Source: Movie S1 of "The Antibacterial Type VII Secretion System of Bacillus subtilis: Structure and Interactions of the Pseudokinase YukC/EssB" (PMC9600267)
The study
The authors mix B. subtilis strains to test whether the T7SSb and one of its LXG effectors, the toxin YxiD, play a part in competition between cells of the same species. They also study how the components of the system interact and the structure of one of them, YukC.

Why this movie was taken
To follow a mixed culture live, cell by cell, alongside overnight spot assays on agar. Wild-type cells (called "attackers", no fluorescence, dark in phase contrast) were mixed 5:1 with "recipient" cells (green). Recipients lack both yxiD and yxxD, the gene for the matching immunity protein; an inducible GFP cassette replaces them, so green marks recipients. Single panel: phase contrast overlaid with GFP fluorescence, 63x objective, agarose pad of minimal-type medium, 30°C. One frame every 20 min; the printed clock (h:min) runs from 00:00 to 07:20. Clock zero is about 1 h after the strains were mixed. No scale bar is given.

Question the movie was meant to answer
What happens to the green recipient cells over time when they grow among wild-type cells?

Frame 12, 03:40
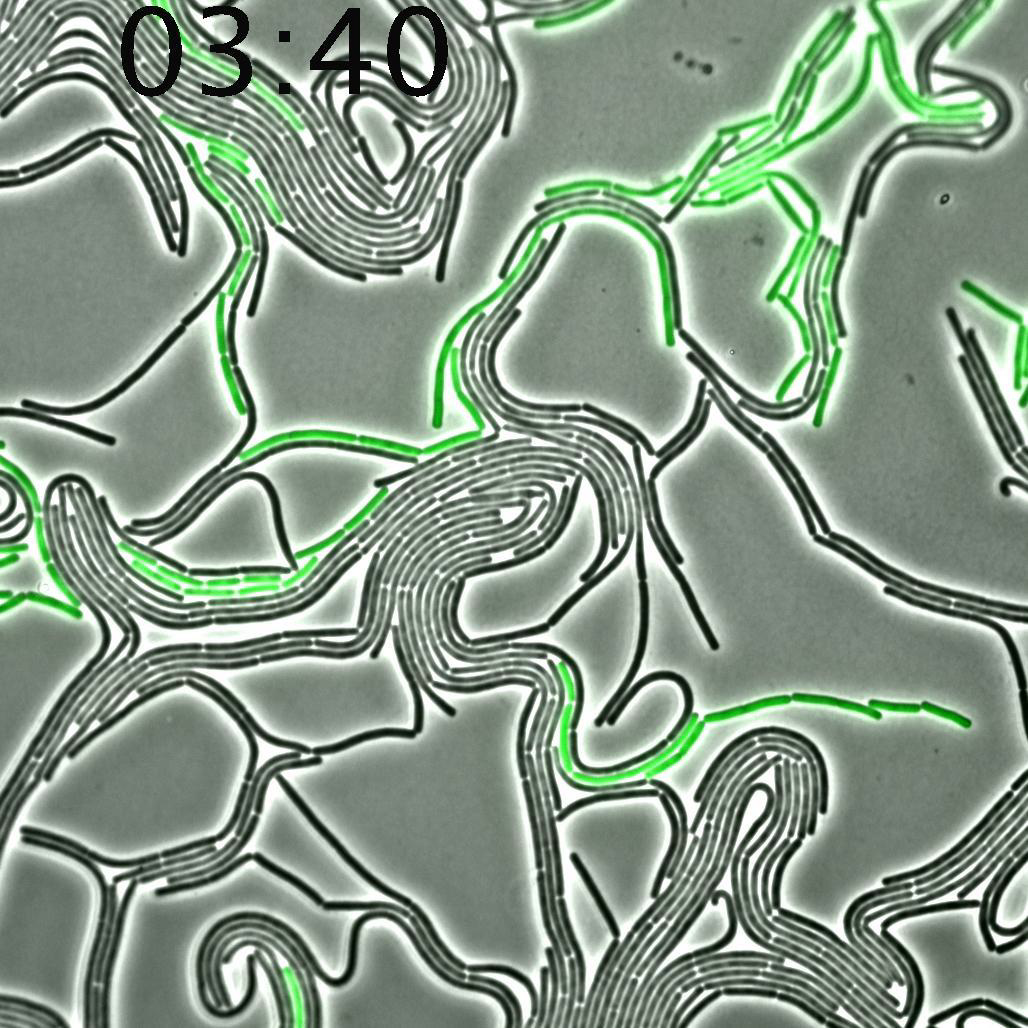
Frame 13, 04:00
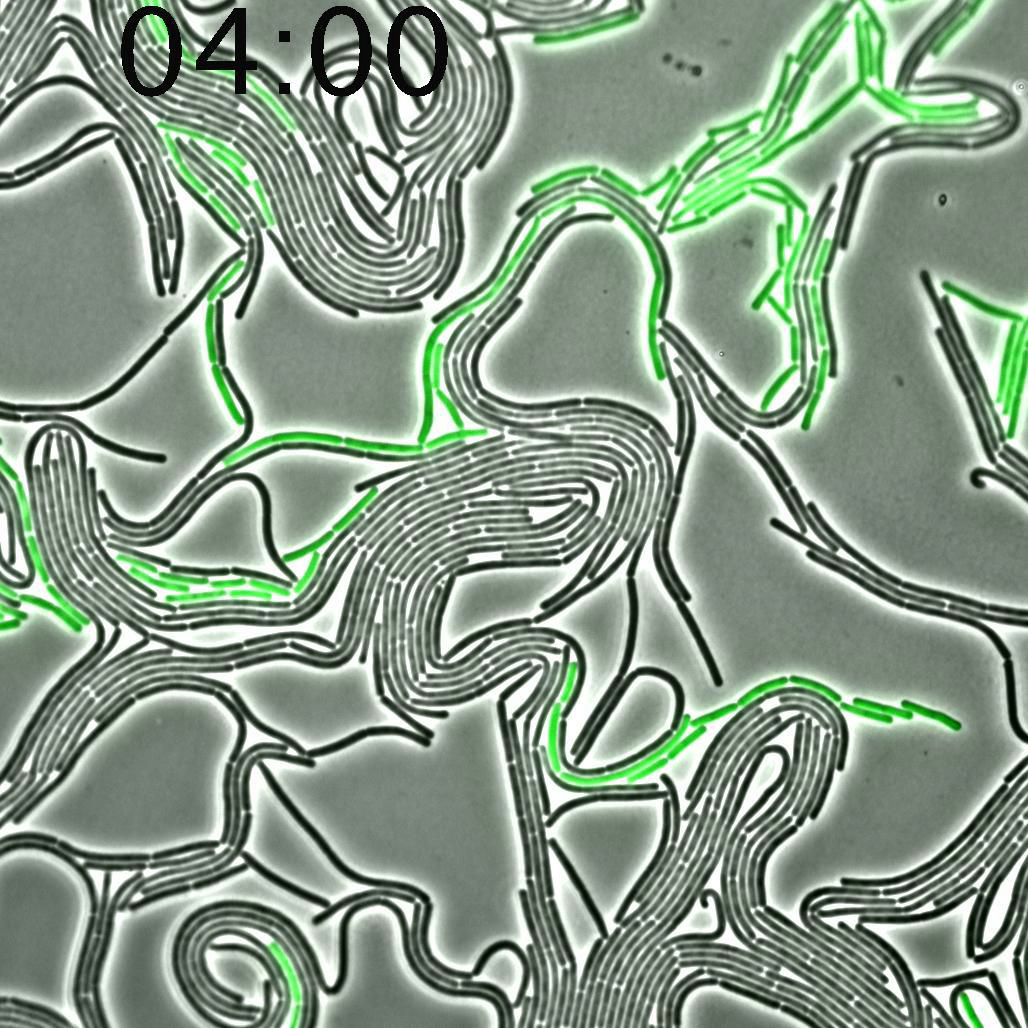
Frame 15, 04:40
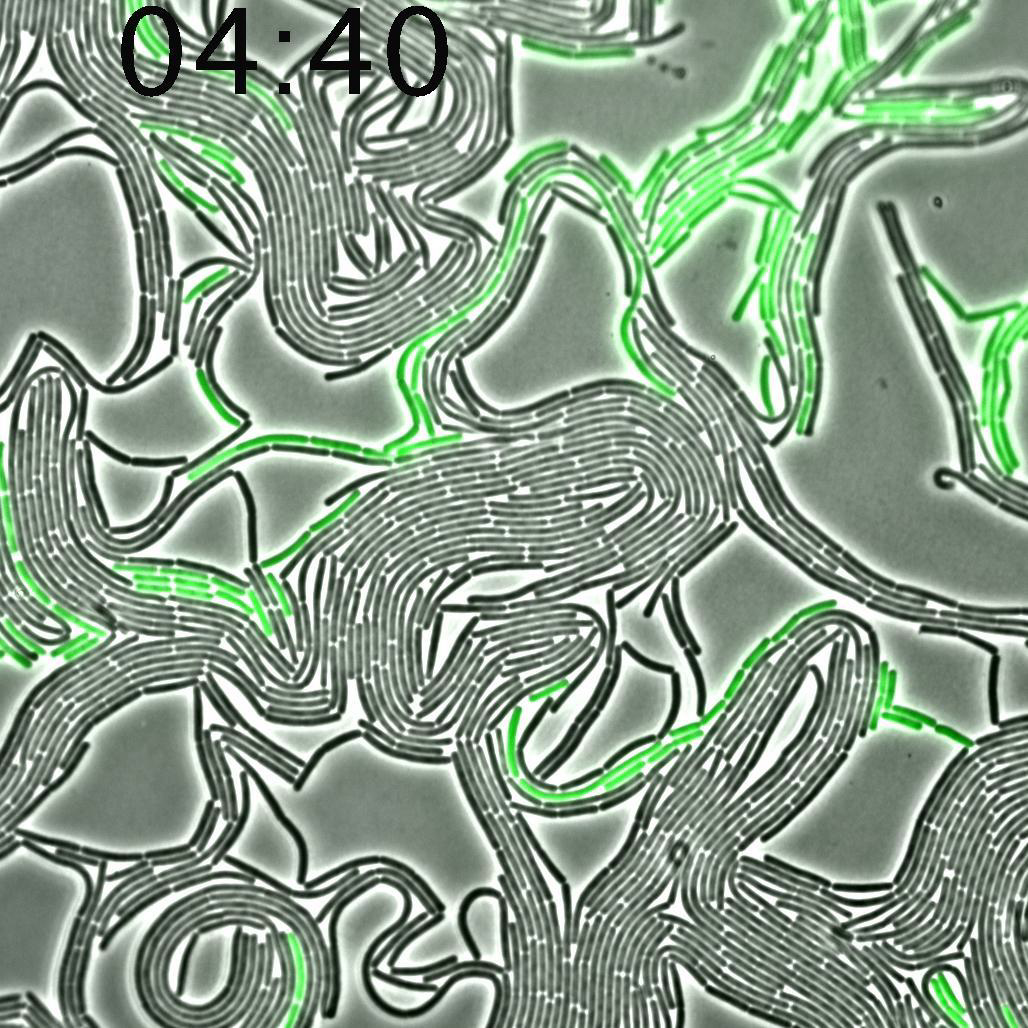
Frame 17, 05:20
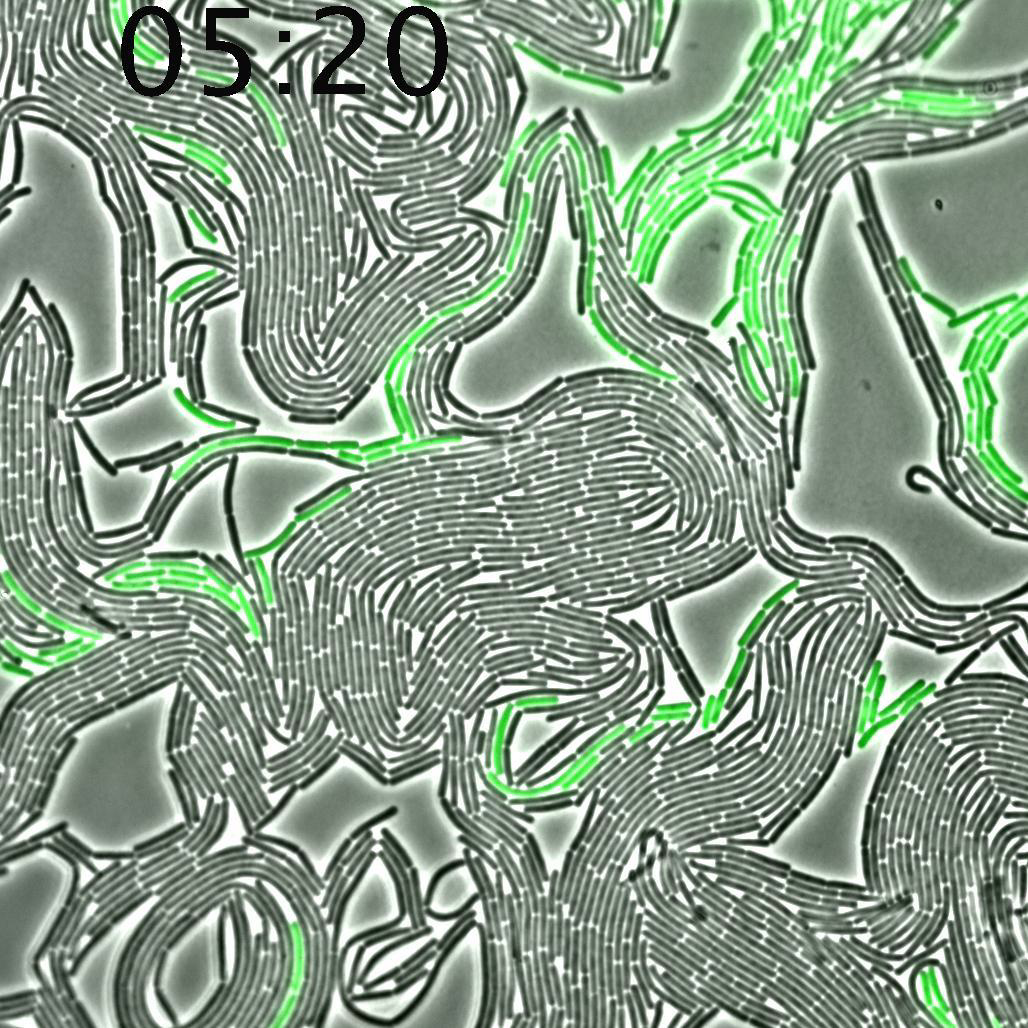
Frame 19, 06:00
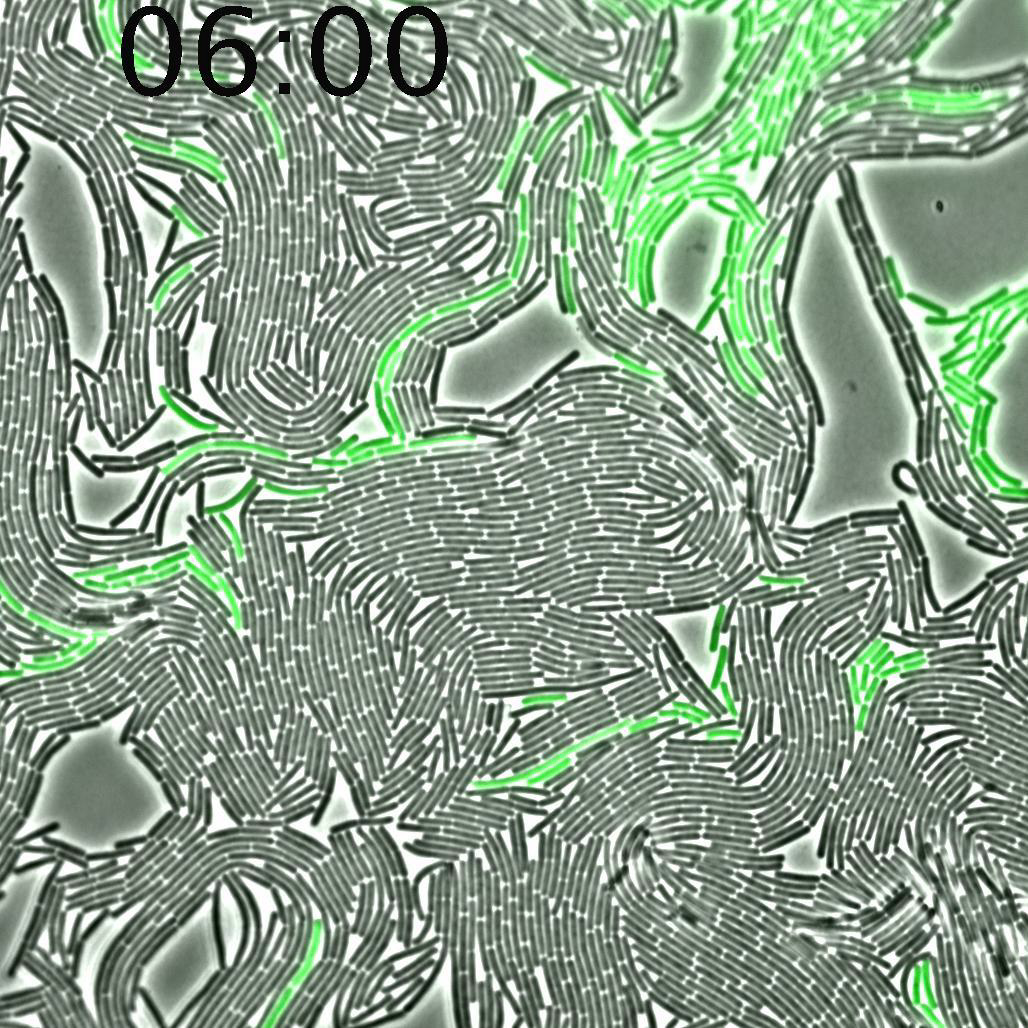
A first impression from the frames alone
Attacker-flanked recipients stop elongating first, then lyse one at a time within a single 20-min interval. Seen: hanging rods stop gaining measurable length from about 03:40. In the slit, GFP-bearing rods at 04:00 and 04:40 are replaced by pale, GFP-free outlines at 04:20 and 05:00, then attackers close over them. Neighbours in the same line keep GFP. Established: the YxiD toxic domain acts as an RNase and need not burst a cell. Inference: lysis is a late, stochastic second step, perhaps autolysins acting on stalled cells, so counting lysed cells would underestimate intoxication. Secretion and toxin entry are not reported here, and the arrested rods and the lysed rods are mostly not the same tracked cells.

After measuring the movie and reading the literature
Cells beside attackers stop growing, later some burst
Unprotected Bacillus subtilis cells lying against toxin-secreting relatives mostly stop getting longer, and some of them later lose their contents within one 20-minute frame interval while others stay intact for more than two hours.

What is missing comes first. No movie uses attackers without YxiD, rescued recipients or a permeability dye, so the toxin responsible, membrane rupture and autolysins are untested. And stalled growth did not single out the cells that were lost: over 40 minutes, 94 of 121 surviving recipients touching attackers were just as stalled.

What is seen is still clear. In the slit, two green rods become pale outlines without GFP between consecutive frames, at 04:20 and 05:00. The left one measured 35, 37, 35 and 30 pixels before loss; the right one was slow but had one growth step. In the chain below, one rod grew 15-27% per frame, then measured 60, 57 and 54 pixels and was gone at 04:40, without a ghost. Its neighbour stayed at 76-79 pixels for 160 minutes and was never lost.

Across the field I traced ten losses. Seven came from cells flat for at least 40 minutes; two had slowed less clearly; one was growing until shortly before. Six left ghosts, five of them from flat cells. So loss usually follows arrest here, but arrest is not shown to cause it.

The arrest is tied to contact. Recipients touching attackers lengthened 4% per 20 minutes (31 of 47 lineages below 10%), those touching only each other 16% (4 of 21), attackers 21% (30 of 248). Beside ΔyukC attackers recipients were not slowed (28%; 17 of 97), even at similar crowding. That points to attacker yukC, from one field per condition. YxiD as the agent rests on the paper's spot assays.

One result cuts against a simple reading. In the control movie, ΔyukC attackers enclosed by recipients also stall: 11 of 13 lineages, against 51 of 410 among themselves; one became a ghost. These recipients lack YxiD. The paper says the strains appear to grow at similar rates, and Kobayashi found no fitness defect in a secretion mutant. I cannot say why.

The paper reports sequential lysis (Fig. 1C) and bulk growth inhibition, but I found no single-cell arrest or delay; Figs S1 and 4 show no cells. The nearest known result is Kobayashi 2021: induced LXG toxins, YxiD included, stop growth without drastic lysis. WapA likewise halts B. megaterium on contact with membranes intact. Arrest is therefore expected. What remains new is its single-cell range under delivered toxin, late loss of some arrested cells, and the reverse arrest.

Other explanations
1. Crowding, starvation or confinement. Seen against: in the slit/hanging region attackers grow 1.19 while recipients grow 1.03 in frames 12-14, and matched crowding in Movie 2 shows no recipient arrest. For: attackers also slow, 1.29 -> 1.10, and recipient-only patches slow to 1.08 in frames 15-18. 6%.
2. Cells elongate normally until they burst. For: 1 of 10 traced losses, without a ghost; a second was fast until its last measured interval; slit right had one x1.17 step. Against: 7 of 10. 12% as main route.
3. Loss is displacement or GFP loss, not lysis. Against: ghosts with lost phase density in 6 of 10. For: 4 of 10 have no ghost, including the hanging rod. 8% for ghosts, about 30% for the other four.
4. Arrest does not lead to lysis; losses are a random draw from contacting cells, most of which are arrested. Not excluded: 94 of 121 survivors look alike. 40%.
5. A non-YxiD factor arrests a minority strain inside the other's patch. For: in Movie 2, 11 of 13 enclosed ΔyukC lineages and 30 of 63 touching both types grew below 1.10, against 51 of 410 among themselves; one stayed 46-51 px over frames 12-18, another became a ghost in frame 15. Those recipients have no YxiD. Against as sole cause: Movie 2 recipients touching attackers are not slowed. 20% that it contributes in Movie 1.
6. Measurement artefact. Against: 573 of 581 links keep GFP class, and the same code finds 1.2-1.3 growth in other classes. 3%.

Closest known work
Nearest: PMC8321402 (opened; Kobayashi 2021). Inducing any of six LXG toxins, YxiD included, inside B. subtilis stops growth at once "but did not lead to drastic cell lysis"; it infers that attacked cells probably stay intact. Same: arrest without prompt lysis. Left as new: single-cell arrest under contact delivery, its duration, and late loss of some arrested cells. It also assigns YxiD DNA loss in B. subtilis, so the first reader's "acts as an RNase" is not settled, and it found no fitness defect in a T7SS-operon mutant, which does not fit the reverse arrest seen in Movie 2.
PMC5566331 (opened). Time-lapse of B. megaterium halted on contact with B. subtilis through WapA, halted cells propidium-iodide negative. Same: contact arrest, intact cells. Differs: toxin, species, no late lysis in the passages read.
PMC12700104 (opened). YxiD toxic domain is a tRNase; membrane disruption in E. coli by electron microscopy. Differs: overexpression, fixed endpoint.
PMC11942605 (opened). LXG contact inhibition in B. velezensis; no single-cell kinetics in the passages found.
PMC5555719 (abstract only). LXG contact-dependent growth inhibition in Streptococcus.

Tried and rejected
Correction after re-checking: my earlier count of nine of ten losses flat for 40 min was too generous; it is 7 of 10.
Arrest as a predictor of loss: tested, no difference from survivors (94 of 121).
Whole-field green area: rejected as growth evidence, because cells leave the field and GFP display brightness changes.
First segmentation: merged neighbours, replaced.
Automatic loss detection: many false flags, so only visually checked cases are used; two of 12 could not be traced.
Movie 1 frames 19-20: flow match poor (0.69), left out of growth summaries.
Movie 2 loss rate: not computed, dense packing.
Literature search for autolysin-mediated lysis of toxin-arrested B. subtilis: no direct test found.

